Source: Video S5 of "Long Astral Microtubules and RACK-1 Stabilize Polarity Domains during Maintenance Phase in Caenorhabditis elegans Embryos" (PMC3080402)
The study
The authors film living one-cell C. elegans embryos, dissected from the worm and mounted under an agarose pad, and use RNAi feeding to ask whether the scaffolding protein RACK-1 and microtubules have a part in cell polarity, that is, the difference between the anterior and posterior cortex.

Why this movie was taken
It is the untreated control for DYN-1, to be compared with a matching movie of a rack-1(RNAi) embryo. The embryo expresses DYN-1-GFP, which reports the large GTPase dynamin (shown in grey; brighter means more DYN-1-GFP). Single panel, anterior left and posterior right. Spinning disk confocal, 63× objective; each frame is a maximum projection of 4 planes 0.5 µm apart at the cortex, so it mainly shows the surface rather than the middle of the cell. Frames are 20 s apart, so 49 frames cover about 16 min. There is no printed clock or scale bar.

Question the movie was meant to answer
How is DYN-1-GFP distributed over the cortex of a control embryo, and does that distribution change over the time filmed?

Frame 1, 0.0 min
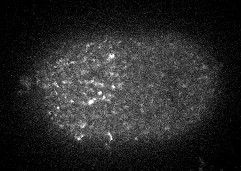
The one-cell embryo is already polarized at its surface: DYN-1-GFP gathers in bright foci and short, ragged clusters over the anterior cortex, out to about mid-cell, while the posterior cortex carries only fine, weak, even signal. Dynamin is a GTPase that assembles around the necks of budding endocytic vesicles and helps sever them, so the foci are probably sites where membrane is being internalized, although a single frame cannot separate active scission from dynamin simply held at the cortex. The few short, bright streaks at the edge of the anterior half may be folds or small ingressions of the membrane.

In other work on this embryo, a cue from the sperm centrosome relaxes the posterior actomyosin cortex. Cortical flow then carries the anterior PAR proteins forward while PAR-2 and PAR-1 occupy the posterior, and dynamin-rich patches accumulate anteriorly along with the contractile network. A boundary near mid-cell fits an embryo late in establishment or entering maintenance, but no PAR protein, nucleus or spindle is visible here to stage it.

This control asks whether the anterior enrichment persists, shifts or fades with the cell cycle, giving the reference for embryos lacking RACK-1, a scaffold being tested for roles in dynamin distribution and polarity.

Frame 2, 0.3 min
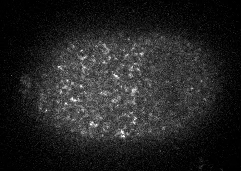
The anterior dynamin domain widens toward the posterior while the patches that make it up are remodelled within 20 s. Its limit moves from mid-length to roughly 60% of the way back: foci in the stretch just behind mid-cell about triple, from 8 to 23, while the number in the middle of the anterior half barely changes. The large DYN-1-GFP clusters there are gone or no longer recognizable, and separate foci and short clusters lie more evenly, with the posterior cortex still weak and fine. So the asymmetry seems to be a regional bias in where dynamin gathers, rather than a fixed set of structures.

The widening could come from cortex relaxing back toward the posterior, or from new assembly there; no reliable common movement of the foci separates these, and the step is only one interval. In other cells dynamin stays at a single endocytic site for only seconds to tens of seconds, so assembly and release probably explain much of the local change, with transport or loss from the thin imaged layer adding to it. The marginal streaks are also gone, so if they were folds they were short-lived.

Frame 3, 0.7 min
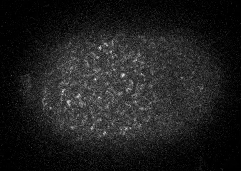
The anterior cortex keeps its dynamin domain, which now reaches about two thirds of the way back, but holds the protein in smaller, weaker assemblies. Most of the bright DYN-1-GFP clusters seen 20 s ago are gone. What remains is a fine grain of dim puncta and short, curved bits with only a few bright foci, while the posterior third is faint and smooth. The change in where dynamin gathers, again within one interval, supports rapid turnover inside a regional bias.

The loss of large clusters could mean that several neighbouring endocytic sites finished together, or that the contractile cortex is relaxing and no longer bunching them. In other work the anterior actomyosin network changes from coarse cables to a finer punctate mesh when polarity passes from establishment to mitotic prophase (PMC3785961). Neither can be chosen without a myosin or actin marker, and the haze dims over both halves, so a slight focus shift or bleaching could also weaken the foci.

Dimming alone would not carry the domain's edge posteriorly, so its widening is probably real. A cortex spreading back after establishment would do this, as would recruitment of dynamin farther posteriorly.

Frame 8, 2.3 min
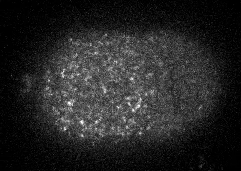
The anterior dynamin domain holds its wider extent while its assemblies repeatedly dissolve and reform. DYN-1-GFP is sparse and weak at 1.0 min, gathers into bright, ragged clusters by 1.3 min, fades by 1.7 min and is strong again from 2.0 min. It now includes a curved group of foci behind mid-cell that was not there 20 s earlier. The domain still ends about two thirds of the way back, with no further steady shift, and the posterior third stays nearly free of clusters.

The brightness swings are fluctuations, so bleaching is not needed to explain them. The haze over the whole embryo dims in the weak frames too, so changes in focus probably contribute. The widened domain, in contrast, persists through weak and strong frames alike, which fits an anterior cortex that has relaxed posteriorly after polarity establishment. In a control embryo of the same study, the GFP-PAR-2 domain draws back in the complementary way, from about half of the cell to the posterior third or less. New clusters at new positions fit local turnover, probably endocytic assembly and release. The asymmetry therefore seems to be maintained by continued preferential recruitment or retention of dynamin anteriorly, possibly by the contractile cortex there, which is unlabelled.

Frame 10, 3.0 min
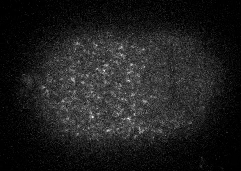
The anterior cortex keeps its dynamin bias while its largest assembly rearranges and disperses within about 40 s. The curved group of DYN-1-GFP foci behind mid-cell gives way by 2.7 min to a compact, bright cluster at almost the same place, and by 3.0 min only a dim spot remains nearby. The foci are now mostly small and spread through the domain, which still ends about two thirds of the way back.

Not every site turns over between frames. One focus just behind mid-cell seems to last through all three frames, almost in place, so lifetimes probably vary. The candidate matches show little shared movement, which argues weakly against strong cortical flow now and would fit polarity being maintained rather than established. The general haze also dims, so the loss of brightness may be partly focus.

Isolated foci appear briefly in the posterior part, so dynamin can probably assemble there too, only rarely; the asymmetry looks like one of frequency or retention, not total exclusion.

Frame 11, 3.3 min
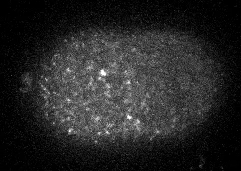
The anterior cortex now concentrates dynamin into fewer, larger assemblies, some apparently built on existing sites. A small DYN-1-GFP focus in the middle of the anterior half is replaced, at almost the same place, by the brightest cluster in the cell. A weaker focus near mid-cell, on one flank, has likewise become a compact cluster. Another mid-cell focus persists nearly unmoved, while many of the small puncta between them fade or blur.

Growth in place suggests that some cortical sites recruit dynamin repeatedly or hold it across intervals, perhaps as endocytic hot spots or where the contractile cortex bunches several sites together; 20 s sampling cannot separate one growing site from new ones arising beside it. A slight focus shift could blur the fine puncta but would not easily explain the selective brightening.

These sites stay put, which again argues against strong cortical flow. The posterior cortex remains smooth, and the domain still ends well behind mid-cell.

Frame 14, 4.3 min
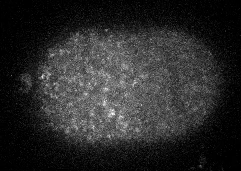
The dynamin domain draws back toward mid-cell while its large assemblies break up. Its posterior limit moves from near two thirds of the cell length to about 58% by 4.0 min and stays there at 4.3 min. Over the same minute most of the anterior field shifts very little, so the retreat probably comes from loss of DYN-1-GFP foci along the rear of the domain more than from forward transport.

The growth seen at 3.3 min did not make lasting structures. By 3.7 min two smaller foci lie where the brightest cluster was, and nothing distinct remains there at 4.3 min, either because one cluster split and drifted or because successive endocytic sites assembled and released. On one flank, an elongated cluster appears at 3.7 min, then a compact one at nearly the same place, then a diffuse patch. Such local persistence probably reflects repeated recruitment or slow disassembly. Small clusters also gather at the anterior pole.

By 4.3 min foci stand out less, but haze has risen over both halves and the anterior cortex remains about one and a half times as bright as the posterior. A deeper focus explains this better than weakened polarity.

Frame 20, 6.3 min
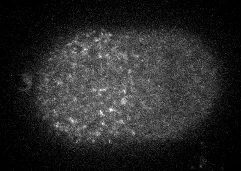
The anterior cortex keeps a steady overall dynamin bias through 6.3 min, while the contrast of its foci rises and falls. The anterior half stays about one and a half times as bright as the posterior throughout; only the sharpness of DYN-1-GFP clusters changes, recovering by 5.0 min, softening again from 5.3 to 6.0 min and returning at 6.3 min. The soft phases therefore probably reflect focus or local disassembly, not lost polarity. The domain holds its limit at about 60% of the cell length, and the posterior cortex shows only rare, brief foci.

Some cortical regions stay active longer than the clusters they hold. Near mid-cell on one flank, a ragged group grows into the brightest cluster at 5.3 min, then loosens into a diffuse patch and a short arc by 6.0 min. On the opposite flank, a likely matching cluster persists from 5.3 to 6.3 min and shifts slightly forward and inward. This suggests repeated dynamin recruitment at local hot spots, perhaps where endocytic sites or contractile cortex are concentrated, with slow local movement. Local turnover and drift leave the larger asymmetry intact, consistent with maintained polarity.

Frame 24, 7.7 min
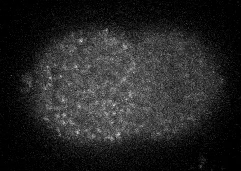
The anterior cortex loses its coarse dynamin clusters but keeps its bias, and the surface may be starting to fold where the domain ends. Through 7.0 min several bright DYN-1-GFP clusters, a pair in the middle of the anterior half and others on the same flank, have likely matches for about 40 s with little shared movement. By 7.3 min most are dimmer or gone, and at 7.7 min mainly fine puncta remain, densest on that flank and near the anterior pole. Dynamin has probably dispersed from long-lived sites, but similar swings have reversed before and focus may contribute.

At 7.7 min the embryo has a shallow notch on one side, slightly behind mid-cell, with a faint, oblique line of signal inward from it, probably infolding membrane. In other work a pseudocleavage furrow forms as polarity establishment ends and then relaxes (PMC3785961). Here the domain has already spread back to two thirds of the cell and partly withdrawn, as a zygote does after establishment, so early cytokinesis is the likelier reading; whether the notch deepens or relaxes will help decide.

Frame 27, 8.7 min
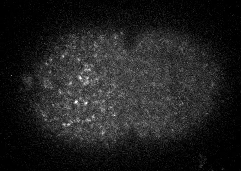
The embryo is now constricting on both sides near mid-cell, and dynamin foci clear from the cortex just in front of the forming furrow. From 8.0 min the stretch around the furrow, which held many DYN-1-GFP foci until 7.7 min, has almost none, so the clustered domain now ends near or ahead of mid-length. The notch deepens, and an opposing, shallower indentation appears from about 8.0 min and is clear by 8.7 min. The oblique line has gone, so it was short-lived or left the imaged layer. Dynamin does not build up along the indentations, so the folding need not involve local dynamin gathering. Contraction of the unlabelled actomyosin cortex probably drives it. In a control embryo of the same study, the GFP-PAR-2 edge also advances to mid-cell just before the furrow forms, which fits cytokinesis with a boundary correction, although pseudocleavage is not excluded.

Meanwhile two bright clusters form in the middle of the anterior half by 8.3 min, then loosen into a ring of smaller foci by 8.7 min. Up to 8.3 min candidate matches lean anteriorly, hinting that flow helped clear the rear. From 8.3 to 8.7 min several foci shift together mainly sideways, perhaps the cortex beginning to turn around the long axis.

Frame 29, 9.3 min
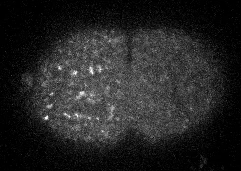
The anterior cortex is turning around the cell's long axis as the constriction advances. Three sets of DYN-1-GFP clusters, a row on one flank, a central pair and foci near the anterior pole, all shift sideways in the same direction from 8.7 or 9.0 min to 9.3 min, continuing the shift of the previous interval, while the embryo's outline stays nearly fixed. Independent turnover would not readily give such a shared shift. In other work, chiral actomyosin forces rotate the cortex in both polarization and cytokinesis, so rotation alone does not settle which furrow this is. During the first cytokinesis it becomes strong when the embryo is compressed between two plates (PMC6803361), so the agarose mount may promote it here. The smooth posterior lacks marks to show whether it turns too. The clusters do not move forward; a small shift toward the furrow appears by 9.0 min, unlike the anterior flow of pseudocleavage.

On one side, the notch has become a narrow slit reaching farther inward, with its lips drawn together; the opposite indentation is broader. Dynamin still does not line the furrow. It gathers instead into fewer, brighter anterior clusters in lengthwise rows, perhaps along lengthwise cortical fibres like those reported in compressed, rotating embryos.

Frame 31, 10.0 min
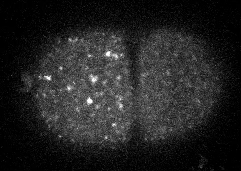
The furrow now crosses the whole imaged surface, and the anterior cortex is moving toward it while still turning around the long axis. The slit on one side lengthens by 9.7 min, and by 10.0 min a continuous dark groove separates the two halves, presumably where membrane has folded below the imaged layer. Three recognizable DYN-1-GFP groups, the central cluster and one on either side, shift sideways together and posteriorly by similar amounts across both intervals, which turnover would not readily produce.

In other work, pseudocleavage accompanies anterior-directed flow, whereas cytokinesis draws cortex toward the equator. This movement therefore favours cytokinesis, and my pseudocleavage alternative at 7.7 min now looks less likely. Completion of division is not yet shown.

The lengthwise rows condense into compact foci, and dynamin still does not line the visible furrow edges. The posterior cortex stays smooth, so if division completes, the anterior daughter should inherit most of the clusters.

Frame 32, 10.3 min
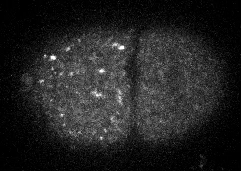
The anterior cortex keeps turning around the long axis while it is drawn toward the furrow. The paired DYN-1-GFP clusters on the leading flank, the central cluster and the one beside it all shift sideways in the same direction as before, and also posteriorly. A group already close to the furrow turns with them but barely moves posteriorly, and becomes a short row parallel to the groove. Cortex therefore seems to converge and compress there, which strengthens the case for cytokinesis. Bright foci near the anterior pole may have moved sideways about twice as far, so the cortex may be shearing, but turnover could mimic those matches.

Dynamin still exchanges on this moving cortex: in the paired clusters the dimmer member becomes the brighter, and the cluster beside the central one turns ragged. The groove still spans the imaged surface without dynamin lining it, and the posterior cortex stays smooth. Deeper closure cannot be seen here.

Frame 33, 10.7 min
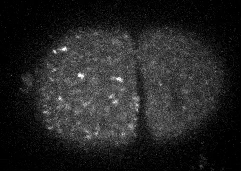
The anterior cortex is now moving mainly toward the furrow, and its one-way turning has stopped. The central DYN-1-GFP cluster, the ragged one beside it and the short row near the groove keep their spacing while shifting posteriorly about twice as far as the groove itself, so cortex is still converging there, as expected of cytokinesis. The three also shift sideways, but back against the direction of the earlier turning. A pair near the anterior pole probably still moves in the old direction, so the cortex may be shearing, with the region near the furrow recoiling; the bright pair on one flank has no secure match. The anterior end looks blunter, under cortical tension or through a small focus change.

The row now lies right on the anterior furrow lip, so my repeated point that dynamin does not line the furrow needs limiting: along one stretch it does, apparently by being carried there rather than newly recruited. The ragged cluster loosens into two foci, so remodelling continues during transport. The posterior cortex carries only a few faint spots, preserving the asymmetry.

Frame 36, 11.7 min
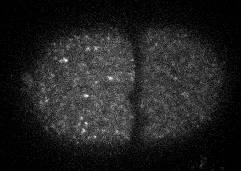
The furrow opens into a broader cleft while the anterior cortex keeps moving toward it and rocks sideways instead of turning one way. At 11.0 min several DYN-1-GFP groups shift posteriorly together with almost no turning. By 11.3 min three groups have probable matches well posterior and displaced sideways in the original direction. From then to 11.7 min two bright clusters, and probably other foci, shift only slightly posteriorly and go back sideways by a similar amount. Convergence is therefore well supported, but the sideways motion reverses between intervals, so it no longer looks like sustained chiral turning; recoil of a cortex under tension, or the cell rocking in its shell, would also fit.

Dynamin does not accumulate at the furrow despite this delivery. The row on the lip is gone at 11.0 min, and the clusters just behind it are no longer recognizable by 11.3 min, leaving weak lip foci. Release is likely, although some may have followed membrane into the cleft. The wider groove fits the daughters' surfaces curving apart, but closure remains unseen.

The anterior end has extended again, so the blunting at 10.7 min was transient or focal. Clusters remain overwhelmingly anterior, so the asymmetry persists through furrowing.

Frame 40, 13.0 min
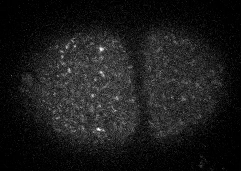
The two halves now look increasingly like separate, rounded cells, and dynamin continues to cluster mainly in the anterior one. The irregular anterior furrow lip straightens by 12.0 min. By 13.0 min the anterior cell's corners curve away from a wider cleft, as expected when cortical tension rounds daughters late in cytokinesis. Closure below the imaged layer is still not shown.

The bright DYN-1-GFP clusters of 11.7 min give way to many dim puncta at 12.0 min. New foci then brighten, leaving a few strong ones and an arc of puncta on one anterior flank by 13.0 min. Local assembly and release therefore seem to continue through furrowing.

Coherent cortical movement can no longer be followed: after 11.7 min the pattern changes too much between frames. A few bright foci could be matched from 12.7 to 13.0 min with a common sideways shift, but such a match is no better than chance and would run against the original turning. Strong convergence and turning have therefore probably ended. A few foci also appear in the posterior cell between 12.0 and 13.0 min, more than during early furrowing, yet the anterior cell keeps most, so the bias passes into the forming daughters.

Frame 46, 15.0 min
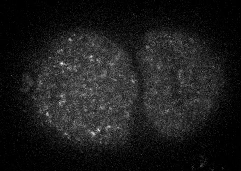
The two daughters now appear to press against each other, and one-way turning of the anterior cortex has stopped. From 13.0 to 13.3 min no secure common movement can be followed. Likely matches then stay almost in place to 13.7 min, and afterwards foci shift back and forth along the long axis, clearly anteriorly at 14.7 min and slightly posteriorly by 15.0 min, without lasting flow. This fits spent cytokinetic forces, with the anterior cell or its cortex rocking. One flank of that cell dents at 14.3 min and has largely smoothed by 14.7 min, perhaps a brief local contraction.

The cleft narrows, and by 15.0 min the anterior cell is rounder and bulges toward its sister. In other work the daughters adhere and flatten together after division, with AB often bulging toward P1. That makes completed cytokinesis likely, although closure is still not seen directly.

Two central DYN-1-GFP foci, or successive sites near them, last until about 14.7 min, then fade. By 15.0 min the brightest clusters lie toward the anterior cell's margins; dynamin may have dispersed centrally, or a deeper focus may be cutting the curved cortex. The posterior cell gains scattered, mostly faint foci, most at 13.7 to 14.0 min, so the bias is softer but still passes to the anterior daughter.

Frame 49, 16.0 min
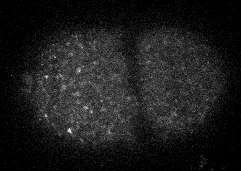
The anterior daughter still holds most of the dynamin clusters, while its margin facing its sister changes shape back and forth. That margin flattens at 15.3 min, bulges again at 15.7 min and draws back into an oblique, wider cleft by 16.0 min. I read the narrowed cleft and bulge at 15.0 min as probable pressing together, but they are not a steady advance; changes in focus or in cortical tension could both produce this, and closure remains unproven.

The DYN-1-GFP foci may move with the margin: several have likely matches farther posterior when it bulges at 15.7 min, and three in the central cell shift anteriorly together when it draws back by 16.0 min. The cell probably rocks or changes shape as a whole, without sustained cortical flow. A marginal cluster dims at 15.7 min and brightens nearby by 16.0 min, as repeated dynamin recruitment would predict.

The posterior daughter carries only transient, weak foci and is nearly smooth by 16.0 min. In this control, then, individual dynamin assemblies turn over, the clustered domain changes width, and the anterior bias persists through furrowing into the apparent daughters.

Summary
DYN-1-GFP reports dynamin, a GTPase that helps sever endocytic vesicles. It gathers in foci over the anterior cortex while the posterior stays nearly smooth, so the embryo is already polarized at 0.0 min. Individual assemblies form, merge, break up and vanish within 20 s to about a minute, though some sites last longer or are reused. The asymmetry is therefore probably maintained by preferential recruitment or retention of dynamin, not by fixed structures. Some brightness swings are partly focus. The domain itself changes width: its posterior limit moves from mid-length to about two thirds back by 0.7 min, returns to about 60% by 4.0 min, and clears from the furrow region at 8.0 min.

A notch appears slightly behind mid-cell at 7.7 min, constriction is two-sided by 8.7 min, and a groove spans the imaged surface by 10.0 min. From about 8.7 to 10.3 min anterior clusters shift together in one direction around the long axis, and from 9.7 min also toward the furrow, presumably on a cortex driven by unlabelled actomyosin. From 10.7 min the sideways shifts reverse back and forth, with no sustained turning, and convergence fades after 11.7 min. The halves round into apparent daughters, so the furrow is most likely cytokinetic, although closure was never seen. The anterior one keeps most clusters.

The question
In this control, DYN-1-GFP is enriched as foci and clusters over the anterior cortex, with weak, fine signal posteriorly (0.0, 3.0 min). The distribution does change within this persistent bias. Its limit widens, narrows and finally meets the furrow, broadly complementary to the GFP-PAR-2 domain in a control embryo of the same study. The pattern inside also shifts, from many small puncta (3.0 min) to fewer, brighter clusters during furrowing (10.7 min). The anterior half stays about 1.4 to 1.5 times as bright as the posterior throughout, including at 4.3 min, when foci merely soften. The posterior daughter gains some weak foci (most at 14.0 min), but the anterior keeps the bias at 16.0 min. The movie answers the question clearly for large-scale distribution, but only partly for its dynamics: 20 s sampling, focus changes and one embryo limit lifetimes and intensities. It does not show how the asymmetry arises, or any role of RACK-1.

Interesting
1. The dynamin domain spreads and withdraws before division (0.0 to 8.0 min). It may follow relaxation and later correction of the PAR and actomyosin boundary. I am fairly confident of the movement, less of its cause. Imaging dynamin with PAR-6 and myosin together would test it.

2. The anterior cortex turns around the long axis early in furrowing (about 8.7 to 10.3 min). This may reflect chiral actomyosin torque, which in other work is promoted by compressing the embryo (PMC6803361). I am confident of the shared movement, less of its cause, and the smooth posterior cannot show whether it turns too. Uncompressed embryos, faster imaging with labelled myosin in both halves, and reduced formin or RhoA activity would test it.

3. Some cortical regions gather dynamin repeatedly, as near mid-cell around 5.3 min. They could be endocytic hot spots or places where contractile cortex bunches sites together. Confidence is moderate, because new neighbours can mimic persistence. Imaging every second with clathrin or actin markers would separate these.

4. Cortex carries clusters toward the furrow (9.7 to 11.3 min), yet dynamin does not build up there, apart from a short row on the anterior lip at 10.7 min. It may be released on arrival or follow membrane inward. Confidence is low, since deeper membrane is unseen; deeper stacks with a membrane marker, or photoconverted dynamin, would help.

